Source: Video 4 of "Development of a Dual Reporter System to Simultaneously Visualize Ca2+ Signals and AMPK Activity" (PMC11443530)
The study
The authors build a phase-separation reporter of the energy-sensing kinase AMPK, designed to gather into bright droplets (clusters) when AMPK phosphorylates it and to disperse when phosphatases act. In the dual version, GCaMP-AMPK-SPARK, the fluorescent part is the calcium sensor GCaMP6f, so one green channel carries both signals: clusters for AMPK, overall brightness for calcium.

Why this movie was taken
It tests the dual reporter in a single EA.hy926 cell (human endothelial line), transiently transfected and perfused with changing buffers: with glucose, without glucose, and with 100 µM ATP plus 15 µM BHQ, which mobilise calcium. Labels give time and buffer. These are processed confocal images: each frame was thresholded automatically to a cluster mask (apparently the magenta) and merged with a cell outline from the raw images (apparently the white), so brightness and calcium cannot be read here. One frame per minute, 0 to 47 min. Scale bar length not stated.

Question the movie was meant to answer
Does the number of reporter clusters in the cell change with the buffer, when, and is any change reversible?

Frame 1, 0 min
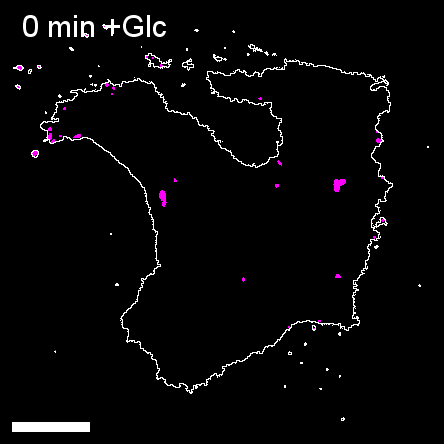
This endothelial cell carries a reporter of its own energy state. AMPK senses a rising AMP/ATP ratio, is switched on by the upstream kinase LKB1, and can also be activated by calcium through CaMKK2, independently of energy status [PMC11576191]. In SPARK-type reporters generally, the phosphorylated substrate peptide is bound by a phosphopeptide-binding domain on neighbouring molecules, and these multivalent links condense the protein into droplets [PMC12632607]. Phosphatases break the links, so cluster number reflects the balance of kinase and phosphatase rather than AMPK alone. Removing glucose tests how far the cell relies on glycolysis for ATP. Extracellular ATP should act on purinergic receptors to release calcium from the ER through IP3, while BHQ blocks the SERCA pumps that would refill it.

With glucose present, the cell is probably near its resting AMPK tone: most of the spread cell body holds no detected clusters. About two dozen spots appear, several gathered at the tip of the long arm or along the cell margin, with two larger patches in the interior. The paper's intensity recording of this same cell shows the arm-tip spots as discrete puncta, so they are not just bright thin edges; basal phosphorylation or pre-existing aggregates could explain them. Spots outside the outline lie in rows on fine processes radiating from the cell edge in that recording, so they are probably beads in the cell's own retraction fibres. This sparse pattern is the baseline.

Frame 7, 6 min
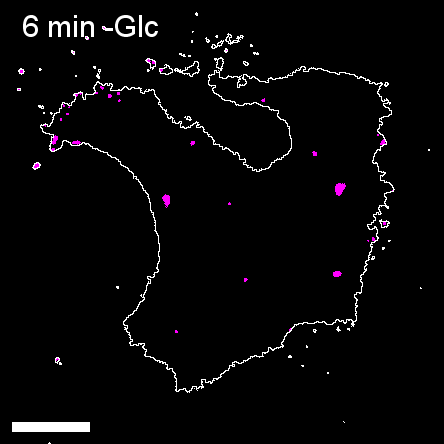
Four minutes after the label switches to glucose-free buffer, the cell shows no clear AMPK response. Most of the cell body still lacks clusters, and the total stays near baseline. The arm tip carries a few more small spots than at the start, but this gain is barely beyond the turnover of faint spots from minute to minute, so it is at most a hint of early, local phosphorylation.

A lag is plausible. Residual glucose must wash out, and phosphocreatine, glycogen or mitochondrial oxidation of other fuels can hold ATP up for a while, keeping AMP low; phosphatases could also offset a modest rise in kinase activity.

The large patch near the concave margin drops out of the mask, including once before glucose removal, then returns in the same place. The intensity recording of the same cell shows it bright and in place in every one of these minutes, so the cell neither dissolves and re-forms it nor loses it from focus; the cluster detection skips it. The patch on the opposite side persists throughout. Both therefore predate the stimulus, as stable aggregates, long-lived condensates or reporter-rich compartments would.

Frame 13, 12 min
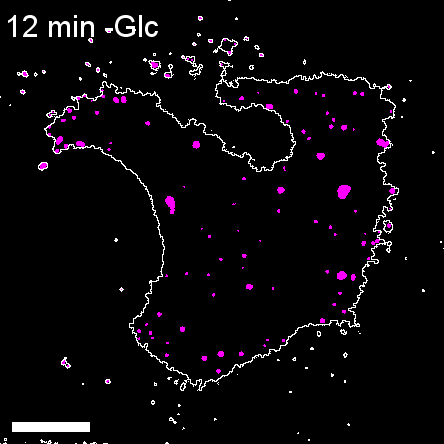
The endothelial cell now shows its first clear AMPK-type response. Reporter clusters begin to multiply at 7 min, about five minutes after the switch to glucose-free buffer. Most of the gain arrives by 8 min, then the number stays roughly level at about three times the 6 min count. The new clusters are spread through the cell body and along its margins, and many hold the same positions from minute to minute, unlike the earlier flicker.

Probably glycolytic ATP supply has fallen enough for rising AMP to activate AMPK, so phosphorylated reporter passes the concentration needed to condense. Such a threshold would explain the abrupt onset after a lag. In the intensity recording of this cell the diffuse reporter dims between 7 and 12 min as the clusters form, as expected if free reporter moves into them; its depletion, a new kinase–phosphatase balance or mitochondria stabilising ATP could set the plateau.

Some existing spots also enlarge, and beads outside the cell outline gain mask signal, so a shift in the automatic threshold may contribute, but a fixed threshold on the intensity recording still gives a threefold rise. The two older patches grow too, the one opposite the concave margin by about 40%, so they appear to take up reporter as well. The patch by the concave margin still drops in and out of the mask, a detection effect.

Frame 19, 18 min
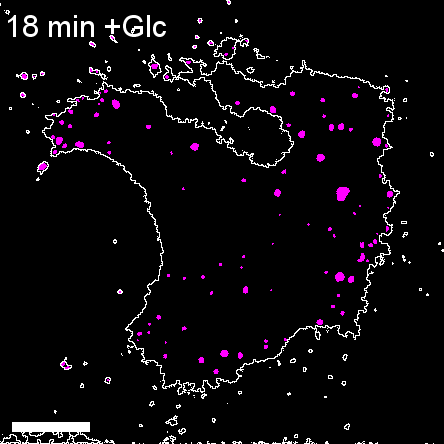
The cell holds its glucose-free response through 17 min, and its reporter clusters now behave like liquid droplets. Beside the notch between arm and body, two neighbouring clusters touch at 13 min, form one elongated body at 14 min and round up by 15 min. Pairs in the arm and near the far upper corner of the cell body also become single, larger clusters, and an elongated one at the margin rounds up. Surface tension would drive this, supporting condensation rather than rigid aggregation for these clusters.

The total is slightly below 12 min, partly because of fusion and partly because faint central spots flicker out, so a small drop need not mean AMPK activity is falling. Some of the enlargement I earlier linked to the threshold may likewise be real coalescence.

Glucose returns on the label at 18 min with no clear dispersal yet. Buffer exchange, ATP recovery and dephosphorylation should all take time. The concave-margin patch is absent again, but it also vanished at 13 min without glucose, so this is not evidence of reversal.

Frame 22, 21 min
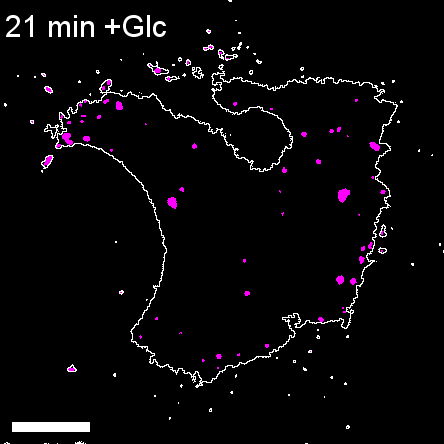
The endothelial cell is now dissolving its AMPK reporter droplets, so the glucose-free response is reversing. Cluster number falls progressively from 19 min and by 21 min is down roughly 40% from 18 min, though still above the starting level. Faint spots in the central and lower cell body go first, while larger clusters around the notch and in the upper body shrink in place, some to dots. Such shrinkage fits loss of material rather than fusion.

Probably restored glycolysis raises ATP and lowers AMP, AMPK activity falls, and phosphatases outpace it, removing the links that hold the droplets together. Loss starts sooner after the label change than formation did, perhaps because phosphatases are already active.

A pure threshold shift is less likely, since the fragment beside the arm tip keeps its signal. In the intensity recording of this cell the diffuse reporter also brightens again as droplets shrink, as if material returns to the cytosol. The arm tip retains several clusters. The large interior patch, which had grown without glucose, has begun to shrink, by about a sixth since 18 min, so it seems to follow the reporter's state too, only more slowly; the concave-margin patch has not left the cell, despite its gaps in the mask.

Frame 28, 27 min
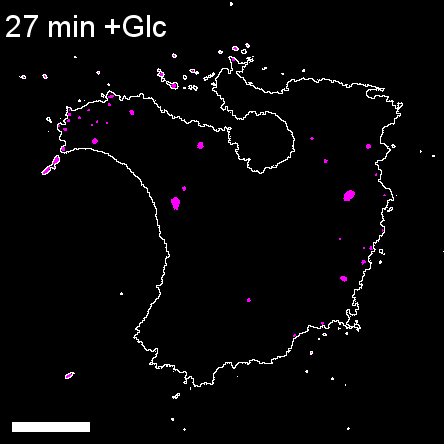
The endothelial cell has nearly finished dissolving its AMPK droplets, so the glucose-free response is largely reversible. Cluster number falls fastest until 23 min, apart from a brief rise of faint spots at 24 min. It then declines slowly to about 60% of the 21 min count, only modestly above baseline. The lower margin clears almost completely, while clusters near the far upper margin and in the arm shrink in place.

The slowing loss is what I would expect if AMPK has returned close to resting tone and phosphatases are clearing the last multivalent links, with larger droplets taking longest. The arm tip keeps many small spots, as it did some at the start; the intensity recording of this cell shows them as true puncta, so local phosphorylation or slow clearance is more likely than bright thin edges. The diffuse reporter recovers towards its starting brightness, consistent with droplets returning their contents.

The arm tip's largest cluster is missing from the mask at 27 min but remains bright in place beside its neighbour in the intensity recording, so it has not dissolved. Both large interior patches persist, but the one opposite the concave margin has shrunk to about its size before glucose removal. It therefore grew and shrank with the response, as a pre-existing condensate that exchanges reporter would.

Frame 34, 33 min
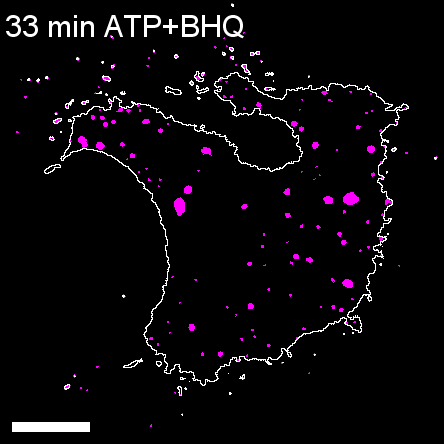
The endothelial cell responds to calcium mobilisation with an abrupt, cell-wide burst of reporter clusters. After 27 min the count had settled just above baseline, with only individual droplets still fading, and at 32 min, the first frame labelled ATP+BHQ, it is unchanged. By 33 min it has risen about fourfold, throughout the cell body and arm.

Probably P2Y-driven ER release with SERCA blocked raises calcium, and CaMKK2 phosphorylates AMPK without needing an energy deficit. That would fit the much faster onset than after glucose removal. In the intensity recording of this same cell, the diffuse GCaMP signal jumps in the same frame, most strongly in the thick cytoplasm between the arm and the far margin.

That brightening must contribute to detection, because dim clusters can cross the threshold. Both interior patches enlarge at once by about 70%, and the arm cluster near the notch, gone at 32 min, reappears larger where the intensity recording still showed a dim body. New specks outside the outline lie on the cell's own fine processes, where beads brighten too, and the arm-tip fragment stays bright although the mask drops it. How long the clusters last, compared with the calcium signal, would help separate new condensation from brightening.

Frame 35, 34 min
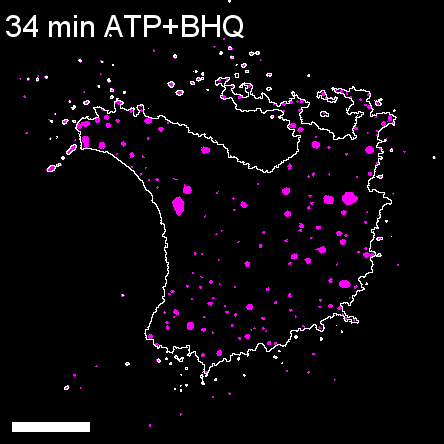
The endothelial cell keeps adding AMPK reporter clusters, so the calcium-triggered response outlasts its first frame. Most newcomers are small and lie in the central and lower cell body, while the larger clusters and both interior patches hold their positions and change little in size. Continued nucleation of phosphorylated reporter would produce this, probably with CaMKK2 still driving AMPK.

The cell outline meanwhile draws in at the arm tip and along the far side, and it breaks open across the thin upper lamella. Calcium can contract endothelial edges through myosin light-chain kinase, but the intensity recording of this cell shows the lamella still spread and carrying more spots than a minute earlier, while its diffuse signal dims. The thin regions have therefore dropped below the outline threshold rather than retracted.

The same recording shows diffuse GCaMP signal falling from its 33 min peak in the lamella and lower body, yet staying high in the thick central cytoplasm. In the lower body, clusters nearly double as the diffuse signal drops, so calcium brightening alone does not explain them; new condensation does, drawing reporter out of the cytosol. Lower diffuse signal could still make faint clusters easier to detect.

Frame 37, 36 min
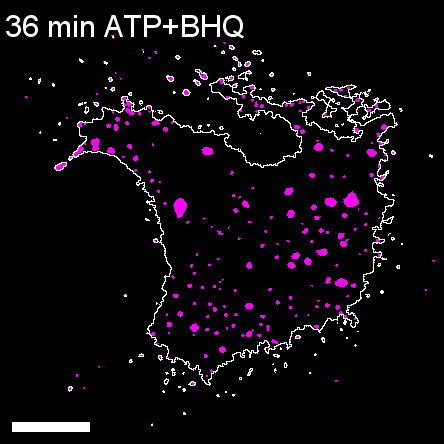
The endothelial cell sustains its AMPK reporter response about four minutes after the ATP+BHQ label appears, and the small droplets are now maturing more than multiplying. Total number is level or only slightly higher than at 34 min, so the burst is slowing. In the upper-right cell body, groups of tiny specks give way to single rounder clusters at nearly the same places, and an irregular spot lower down enlarges and rounds. Local fusion, or continued recruitment of phosphorylated reporter, would produce this; one-minute sampling cannot separate them. Either suggests that kinase activity, probably still driven by CaMKK2, outpaces phosphatases.

The round cluster beside the concave-margin patch keeps its size at 35 min and then drops out of the mask at 36 min. In the intensity recording of this cell it stays bright in place, touching an irregular reporter-rich structure towards the arm, so it has neither dissolved nor fused with the patch.

Parts of the thin upper lamella regain their outline, which favours fluctuating detection over lasting retraction and also limits confidence in the faintest spots.

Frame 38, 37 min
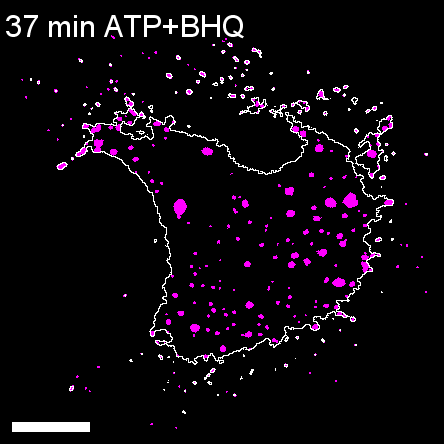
The endothelial cell holds its AMPK reporter droplets at a near-steady number although its detected outline suddenly encloses about a fifth less area. Most clusters in the central and upper-right body keep their positions and sizes, suggesting that kinase and phosphatase are near balance five minutes after the ATP+BHQ label appears. Only faint spots turn over. A count limited to the outlined cell would fall slightly, because clusters in the thin upper lamella are now excluded.

The cell has hardly contracted in this minute. Droplets across the body move together by less than 1%, and a large cluster at the upper far edge stays put while the outline around it separates from the body. In the intensity recording of this cell the lamella and the thin margins are still spread, only dim. Calcium-driven myosin light-chain kinase could be adding slow tension, but the abrupt retreat of the outline is loss of faint diffuse signal. Some reporter has probably left these thin regions for their droplets, making edges harder to detect just where clusters remain.

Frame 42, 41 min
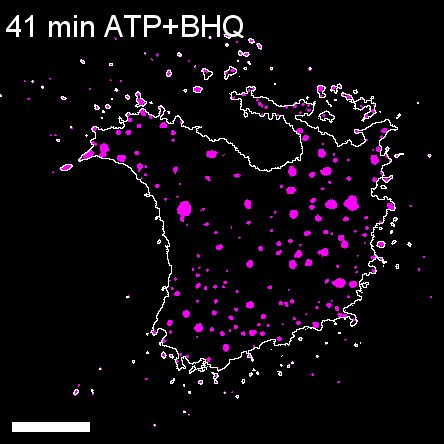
The endothelial cell sustains its AMPK reporter response nine minutes after the ATP+BHQ label appears. Total cluster number stays roughly level while individual clusters turn over, as expected if kinase activity and phosphatases are close to balance. BHQ should slow ER refilling, so calcium, possibly with store-operated entry, could keep CaMKK2 active; slow dephosphorylation would also preserve droplets. In the intensity recording of this cell, diffuse GCaMP signal stays high in the thick central cytoplasm, consistent with lasting calcium elevation there. In the lower body and lamella it is far below its peak, yet clusters persist, which strengthens the case for real condensation.

Beneath the notch, a droplet is detected small at 38 min, enlarges by 39 min and then persists; in the intensity recording a dim body already there brightens, consistent with recruitment of phosphorylated reporter. The second large cluster, detected beside it from 40 min, was bright in place throughout and had only been skipped by the mask. The touching pair at the notch's far edge does not fuse.

The far upper edge regains its outline by 38 min, enclosing the excluded large cluster again, as fluctuating thin-edge detection would allow. Beneath these jumps, droplets across the body converge slowly, by about 1% since 37 min, so a slight real contraction is possible.

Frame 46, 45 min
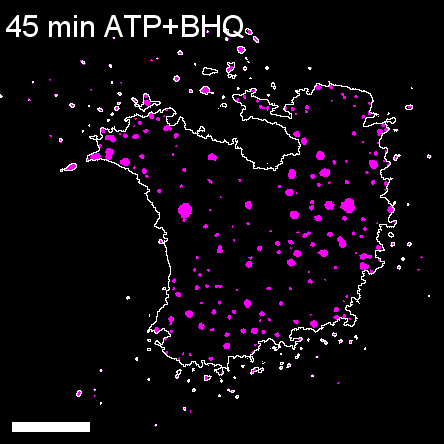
The endothelial cell still maintains its AMPK reporter response 13 minutes after the ATP+BHQ label appears, with cluster number level or only slightly lower as faint spots thin out in the lower body. Most larger clusters in the upper body and around the notch hold position and size, as expected if sustained CaMKK2–AMPK activity, or slow dephosphorylation, keeps them condensed. Because the stimulus is not withdrawn here, reversibility of this response remains untested.

Individual droplets keep remodelling. Two neighbours in the right-hand body, already side by side at 41 min, form one elongated body by 44 min; it has not rounded by 45 min, so fusion is probable but incomplete. The intensity recording of this cell shows the same joining.

Other apparent changes are gaps in detection rather than droplet behaviour. The pair of clusters at the far margin, back in the mask at 43 min, stays bright through the minutes when it is missing. The large pair below it, absent from the mask at 45 min, is likewise still bright and in place, so it has neither dissolved nor left focus.

The upper lamella's outline reconnects by 45 min around spots already detected there, further supporting fluctuating thin-edge detection over lasting retraction.

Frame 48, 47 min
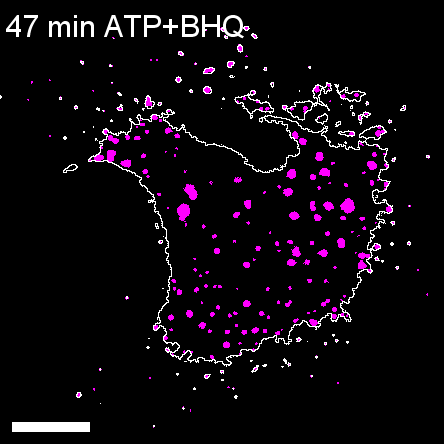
The endothelial cell still holds its AMPK reporter response 15 minutes after the ATP+BHQ label appears, with total cluster number level or slightly lower. The pair that merged in the right-hand body becomes a compact oval, completing the fusion I called incomplete and showing that the droplets remain liquid.

Beside the concave margin, the large patch vanishes from the mask at 46 min and returns at 47 min, while an elongated cluster is detected next to it. In the intensity recording of this cell the patch never leaves, and the elongated object is the round droplet already beside it, adjoining an irregular reporter-rich structure towards the arm. The large pair near the far lower margin, detected only at 46 min, is present throughout too. Such jumps come from detection, not from condensation or focus. The upper lamella's outline fragments again around spots that stay put, so a count limited to the main outline would dip without real dissolution.

Overall, glucose withdrawal gave a delayed, largely reversible response, probably through rising AMP. ATP+BHQ gave a faster, larger and lasting one, probably through calcium and CaMKK2, although detection contributes and reversal was not tested.

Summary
This endothelial cell's reporter condenses when AMPK phosphorylates it and disperses when phosphatases win, so cluster number reports the balance between them. With glucose, the cell held about two dozen spots. After glucose removal (label at 2 min), clusters multiplied abruptly at 7-8 min to roughly three times the 6 min count. Some then fused and rounded like liquid (13-15 min). Probably falling glycolytic ATP raised AMP and activated AMPK after a lag. Glucose returned at 18 min; droplets shrank and disappeared from 19 min, most by 27 min, and the count then stayed near baseline to 32 min. In the paper's intensity recording of this same cell, diffuse reporter dimmed as droplets formed and recovered as they dissolved.

The cell responded to ATP+BHQ (label at 32 min) by 33 min with a cell-wide burst. Small clusters kept accumulating until about 36 min, and the number stayed high, with turnover and another fusion, to 47 min. In other cells calcium activates AMPK through CaMKK2 [PMC11576191], a likely but untested route here. Two interior patches existed beforehand, but they grew without glucose and shrank after its return, so they too seem to exchange reporter.

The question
Mostly answered for this cell. Cluster number changed with buffer: up at 7-8 min, about five minutes after the glucose-free label; down from 19 min, one minute after glucose returned; and up about fourfold by 33 min, one minute after the ATP+BHQ label. The glucose-free response was largely reversible (compare 18, 27 and 32 min). ATP+BHQ was never withdrawn, so reversal of that response was not tested. The directions are clear, and a fixed threshold on the intensity recording reproduces them; exact counts are not, because the mask intermittently skips bright clusters and the outline fragments where the cell is thin. Calcium-driven brightening could inflate the 33 min jump, but in the lower body clusters nearly doubled from 33 to 34 min while diffuse signal fell. Calcium and AMPK share one reporter and were not measured independently.

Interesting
First, droplets began dissolving sooner after glucose returned than they formed after its removal. Phosphatases may be constantly active while ATP reserves delay AMPK. I am moderately confident in the timing, less in the cause; phosphatase inhibitors, an ATP sensor and measured buffer exchange would test it.

Second, the cell body draws in slightly after ATP+BHQ: tracked droplets converge by about 3% in each direction from 33 to 47 min, against almost none from 27 to 32 min. The much larger shrinkage of the outline is mainly dimming of thin lamella that stays spread in the intensity recording. Calcium-driven actomyosin contraction is possible; confidence is moderate for the convergence and low for the cause, since about 1% also occurred without glucose. A membrane marker, with and without myosin or ROCK inhibitors, would test it.

Third, the two interior patches are present from start to finish; gaps in the concave-margin patch are detection failures. The opposite patch grew by about 40% without glucose and returned to its starting size by 27 min, and the concave-margin one changed similarly but recovered less fully. They may be long-lived condensates or compartments to which phosphorylated reporter is added. Persistence is fairly certain, identity is not; FRAP, organelle markers and a non-phosphorylatable reporter would test it.

